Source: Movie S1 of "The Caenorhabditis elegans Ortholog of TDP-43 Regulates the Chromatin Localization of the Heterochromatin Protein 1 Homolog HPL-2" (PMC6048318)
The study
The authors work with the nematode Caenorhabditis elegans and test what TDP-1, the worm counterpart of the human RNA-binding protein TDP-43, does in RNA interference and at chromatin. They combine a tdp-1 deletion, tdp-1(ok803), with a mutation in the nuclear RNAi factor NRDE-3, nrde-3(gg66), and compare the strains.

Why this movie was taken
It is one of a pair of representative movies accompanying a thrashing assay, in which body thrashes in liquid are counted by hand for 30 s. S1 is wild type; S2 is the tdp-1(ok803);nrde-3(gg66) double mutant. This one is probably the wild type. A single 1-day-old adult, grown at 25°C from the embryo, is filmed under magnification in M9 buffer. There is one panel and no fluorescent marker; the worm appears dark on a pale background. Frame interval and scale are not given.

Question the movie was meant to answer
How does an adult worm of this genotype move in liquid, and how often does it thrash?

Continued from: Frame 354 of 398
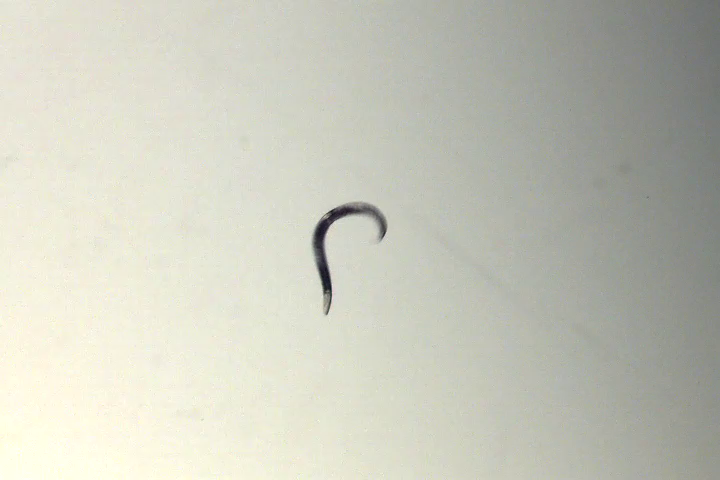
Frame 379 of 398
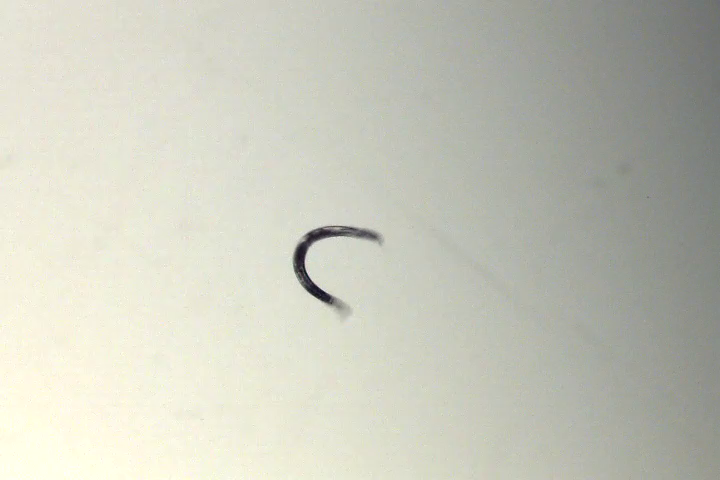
The motor circuit starts an opposite stroke in the head, but drives it only weakly before returning to the favoured side. The anterior curves slightly the opposite way by frame 358, then the clear head tip hooks back by 362. The new head bend spreads through the anterior body and midbody, forming a deep C by 375. Meanwhile the shallow opposite curve is displaced toward the tail, where a faint inflection at 371–375 separates the new bend from the old tail hook. This rearward order supports forward swimming, with B-type motor neurons and stretch feedback probably relaying both bends.

By 379 the tail hook has largely opened and the blurred head sweeps outward again, roughly 28 frames after its previous release. The head thus alternates while the trunk bends deeply on one side only, as it did around frames 226 and 329. Cholinergic drive or GABAergic release may be unequal between sides, perhaps from a steering bias, but this does not identify genotype. Such shallow return strokes could be missed in a hand count.

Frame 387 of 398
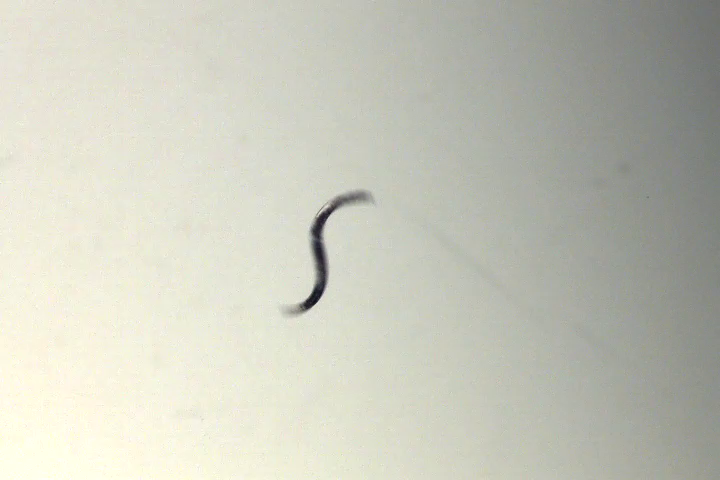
The motor circuit now drives a strong opposite stroke from the head into the midbody, unlike the shallow return strokes around frames 322 and 354. The clear head sweeps outward through frame 382, already curves the opposite way by 383–384, and by 387 the worm forms an S, with the new bend filling roughly the anterior half. The old bend retreats into the posterior as the point where curvature changes sign moves rearward. Excitation has probably switched sides in the head first, with B-type motor neurons and stretch feedback recruiting muscle behind it and GABAergic inhibition releasing the old side.

The whip-like tail tip at 382 and the sharp front edge of the dark intestine again support forward swimming. The tail blurs while keeping its old bend, so it may be swung partly by the stroke ahead rather than reversing itself.

Like the stroke at frames 252–259, this weakens my frame 379 idea of a persistent imbalance between sides: the disfavoured muscle can bend the anterior body strongly within about eight frames. Propagation to the tail remains unseen.

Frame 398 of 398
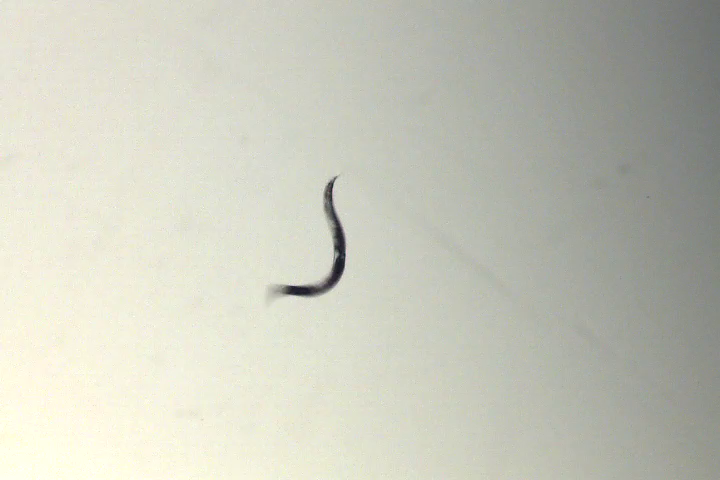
The motor circuit deepens the opposite stroke and carries it rearward, then starts the next one in the head. The anterior bend tightens into a hook by frame 393, while the old bend retreats from the posterior half to a shallow curve near the fine-tipped tail. B-type motor neurons and stretch feedback probably recruit the midbody, with GABAergic inhibition releasing the old side. After a brief hold, the clear head straightens by 396; at 398 it sweeps outward, its tip turning the other way while the bend it leaves sits in the midbody.

Among the head-led strokes to this usually weaker side, this one carries the deepest bend into the midbody, supporting forward swimming and further weakening the idea of a fixed imbalance between sides. The tail still has not reversed when the movie ends.

The head swung out about 17 frames ago, against 28 for the interval before, so rhythm stays irregular. The worm can bend strongly both ways, but holds and coils interrupt thrashing; without a frame interval or comparison strain, neither rate nor genotype effect can be judged.

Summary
The worm swims by bending its pressurised body. In other work, cholinergic motor neurons contract muscle on one side, GABAergic neurons relax the other, and stretch-sensitive coupling relays each bend. The movie shows only the movement; its neuronal causes are inferred.

The worm stays active but irregular. It holds a deep coil, then unrolls after about frame 41 and starts a head-led stroke that fades by 76. From about 81 to 147, bends start at the tail and travel toward the head, as in backward swimming (frame 108 shows the tail recurving while the body remains in a C). A head-led deep turn follows at 152–176, with re-coiling at 201. From 209 to the end the clear head leads each stroke, as in forward swimming, interrupted by another coil at 288–312. Bends to one side travel far back; bends to the other usually fade near the midbody. The deepest of these reaches the midbody at 383–398, and the tail has not reversed when the movie ends.

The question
The movie answers this partly. It shows how this worm moves: the head changes sides about 17 times, but the midbody clearly does so only five times (about 98, 131, 261, 274 and 392), because holds, coils and fading strokes intervene. Good examples are the tail-led strokes at 87–147, the coils at 176, 201 and 288–302, and the head-led stroke at 383–398. Most images are repeated, leaving about 224 distinct views, and no frame interval is given, so this is not a rate. The worm's centre wanders only about 0.4 body lengths.

The companion worm differs clearly. In its sustained stretches the midbody changes sides about every 8–10 frames, and it travels nearly two body lengths, leaving the field. It also coils: its body overlaps itself in about 17% of tracked frames, against 20% here. If both files run at the same speed, this worm is the slower of the pair. The paper's caption gives movement defects to the double mutant, so the behaviour fits the mutant better than wild type, against the file order. The label should be checked, and one worm per strain cannot prove a tdp-1;nrde-3 effect.

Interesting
1. Every coil (before 41, 176, 201, 288–312), and the nearly closed C at 346, bends to the same side, taking the head as tracked and assuming no body roll. This could be repeated omega-like ventral turning or weak inhibition of that side. The shared side is well supported, its cause unknown; coiling in the companion worm argues against coiling alone marking the genotype. Using the vulva to score ventral versus dorsal, imaging calcium in SMD, RIV and GABAergic neurons, and comparing many worms of both strains would help.

2. Tail-led strokes precede a deep turn (87–176), as in the reversal-to-turn sequence of escape (PMC3614513). I am fairly confident of the direction, since the clear head and whip-like tail are distinct then. AVA calcium imaging or silencing would test the cause.

3. Head strokes to one side lose depth before the posterior (63–76, 210–240, 259–274, 316–340, 354–371), so the head alternates more often than the trunk. Weak stretch coupling, a steering bias or weak cross-inhibition could each do this; in other work, worms lacking GABA transmission swim with a lower bending frequency (PMC7986531). I am confident of the pattern, not the cause. Curvature maps from timed recordings of many worms, with B-type and GABAergic motor neuron imaging, would separate these.

